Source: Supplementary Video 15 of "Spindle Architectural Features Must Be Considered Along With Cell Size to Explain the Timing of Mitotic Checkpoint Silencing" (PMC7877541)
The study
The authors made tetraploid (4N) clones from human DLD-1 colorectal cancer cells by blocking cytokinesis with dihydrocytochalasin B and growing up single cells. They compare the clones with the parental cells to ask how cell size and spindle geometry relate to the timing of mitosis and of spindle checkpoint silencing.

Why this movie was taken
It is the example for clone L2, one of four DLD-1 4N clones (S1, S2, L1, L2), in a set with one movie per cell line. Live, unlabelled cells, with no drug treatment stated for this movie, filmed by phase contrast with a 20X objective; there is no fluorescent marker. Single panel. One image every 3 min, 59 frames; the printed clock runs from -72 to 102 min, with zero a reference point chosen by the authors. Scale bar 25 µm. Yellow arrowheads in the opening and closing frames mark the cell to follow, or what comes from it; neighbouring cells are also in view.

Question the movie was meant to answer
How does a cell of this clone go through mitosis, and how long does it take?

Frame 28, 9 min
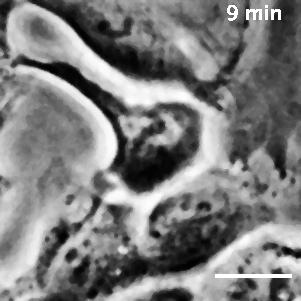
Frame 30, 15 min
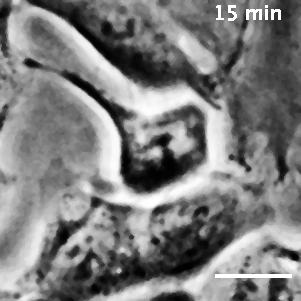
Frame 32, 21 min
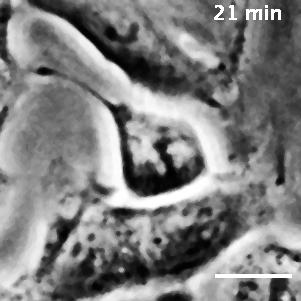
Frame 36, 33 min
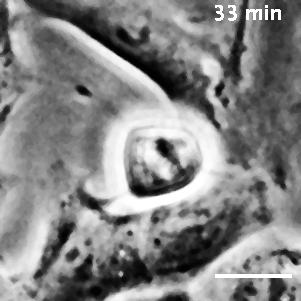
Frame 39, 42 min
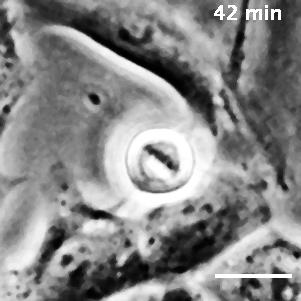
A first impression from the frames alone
The plate axis turns by roughly a right angle, so the cell divides across its interphase long axis and across its only long visible tail. Seen: at 6-9 min the first dark bar lies roughly across the tail direction, as expected for a spindle along the old long axis. By 21 min it is close to upright, and at 27-42 min it leans progressively until it lies nearly parallel to the tail's former direction. The daughters then separate about perpendicular to that direction. The notes recorded only the last 20 degrees. Established: spindles often align with the interphase long axis and with retraction-fibre pull. Inference: late rounding may have erased the shape cue, short side adhesions at the lower corners may dominate, or the first bar was one arm of a multi-armed figure that dissolved while another became the plate. The outcome also leaves both daughters facing the free substrate.

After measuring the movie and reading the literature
Chromosome bar rearranges before a crosswise cell division
In one tetraploid cancer cell, the dark bar thought to be the chromosomes does not simply swing round: two arms are seen together, one is lost, the other turns about 30 to 40 degrees further, and the cell divides across its original length.

What cannot be tested comes first: this is one unlabelled cell in two dimensions. Chromosomes, poles and adhesions are inferred, and the two-arm ray test was not run in the other movies.

The off-axis division is seen. Before rounding the long axis of the L2 cell lay at 140-160 degrees. The final plate lay at 143 degrees and the daughters separated at 47 degrees, so the cell divided across its former length and tail.

The 'turn' is only partly as described. At 6-9 min a dark bar lies at 35-41 degrees. At 12, 15 and 18 min two arms are visible with a trough between them, and at 18 min the combined figure has no usable axis. At 21 min the first arm is weak and the second strong. One bar then turns from 102-112 to 143 degrees, by 31-41 degrees. I read most of the right-angle change as rearrangement followed by a moderate true turn. One reading goes against a clean loss: at 24 min the first-arm rays are dark again, probably because the hand-placed node lay beside a bent bar.

The arms could be congressing chromosomes, a ring seen obliquely, or a transient multipolar figure. L2 has more unaligned chromosomes and more multipolar spindles than parental cells, but multipolarity is still only about 6.5%. Colorectal cancer cells are known to resolve multipolar prometaphase spindles before anaphase.

Other movies: two arms were seen by eye in 0 of 4. A large early axis change appears in 1 of 4, S2, from 129-145 to about 40 degrees, so an early change of direction is not peculiar to L2. Division lay 6, 24 and 5 degrees from the interphase axis in S1, S2 and L1; DLD-1 was too compact to judge. One far-off-axis cell among four is about what chance gives, since 22% of random axes deviate by 70 degrees or more.

The cause is not established. Complete body outlines at 9-12 min lie near the later spindle axis (42-44 degrees) but are almost round (1.13-1.17). Others do not fit: 140 at 6 min, 31 at 15, 23-26 at 18, and 138-176 from 21 to 30 min. The published rule that the last prometaphase axis predicts division is therefore not met, though that paper too reports cells off a clear interphase axis.

Figure 3A shows this cell's outcome but skips 3-24 min, and the passages I found do not measure orientation. Verdict: off-axis division seen, rotation partly misread, known kinds of event, one cell, cause open.

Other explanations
1. Rigid whole-spindle rotation through about 75-105 deg: about 15%. For: monotonic angle after 21 min. Against: two simultaneous arms and no usable axis at 18 min.
2. Early bar is cytoplasm or organelles between clear zones: about 10%. For: unlabelled, very dark cytoplasm beside it. Against: it appears as the nucleus disappears, and its centroid moves steadily towards the later plate (148,134 to 163,152).
3. Ring or disc seen tilted, then edge-on: included in the 50% above. For: in DLD-1 the plate fades and returns within minutes (ridge 147, 14, 32, 167, 151, 129).
4. Loss of shape memory, by fibre loss or dominant lower corners: possible cause of the division axis, untested. For: the tail thins and separates as a dark spot by about 24-33 min; a lower-left corner and a strand at the lower right persist. Against: an upper-left corner also persists to 30 min.
5. Chance: a random in-plane axis is at least 70 deg off in about 22% of cells. One such cell among four with a usable reference (L2, S1, S2, L1) is about what chance gives, so it needs no special cause.
Remaining about 5%: other imaging or projection effects.

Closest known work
Nearest opened, for the off-axis division: PMC12193269. In HeLa a subset of cells fails to align with a clear interphase axis; the last prometaphase axis predicts better (also NIH/3T3). Same: a clear axis, division off it. Differs: here the last outlines (138-176 deg at 24-30 min) do not predict the 47 deg division.
Nearest opened, for the bar: PMC2719800. Colorectal cancer cells form multipolar prometaphase spindles that become bipolar before anaphase. Same kind only if our arms are multipolar; poles are not visible here.
Also opened: PMC4910015, edge retraction correlates with spindle axis in HeLa; here the main retraction runs along the tail, roughly across the final spindle. PMC7614879, Ras-V12 severs retraction fibres and misorients division in MCF10A; fibres are not resolved here.
Abstract only: PMC7521479.
Left as new: only this cell's sequence of two arms followed by off-axis division, with no shown causal link.

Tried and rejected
- Radial-profile outline: cut off a corner and jumped to the halo; rejected.
- Halo-threshold outline: fails from 33 min, and partial at 12, 15 and 21 min for some thresholds. The elongated 41-43 deg results at 15 min (aspect ratio 1.66-1.74) cut off the upper-left corner and were wrongly called near-complete in my first version; the complete outline there is 31 deg, 1.22.
- Top-strip registration: unstable.
- Moment angle at 18 min: no usable axis.
- 'Last prometaphase axis' as explanation: rejected by the 24-30 min outlines.
- Ridge method: positive control found the S2 plate at 34-47 deg over 12-48 min, matching the frames; unreliable in L1.
- Not possible here: labelled 3D imaging, laser cutting, more L2 cells. Not run: ray test in movies 11-14.

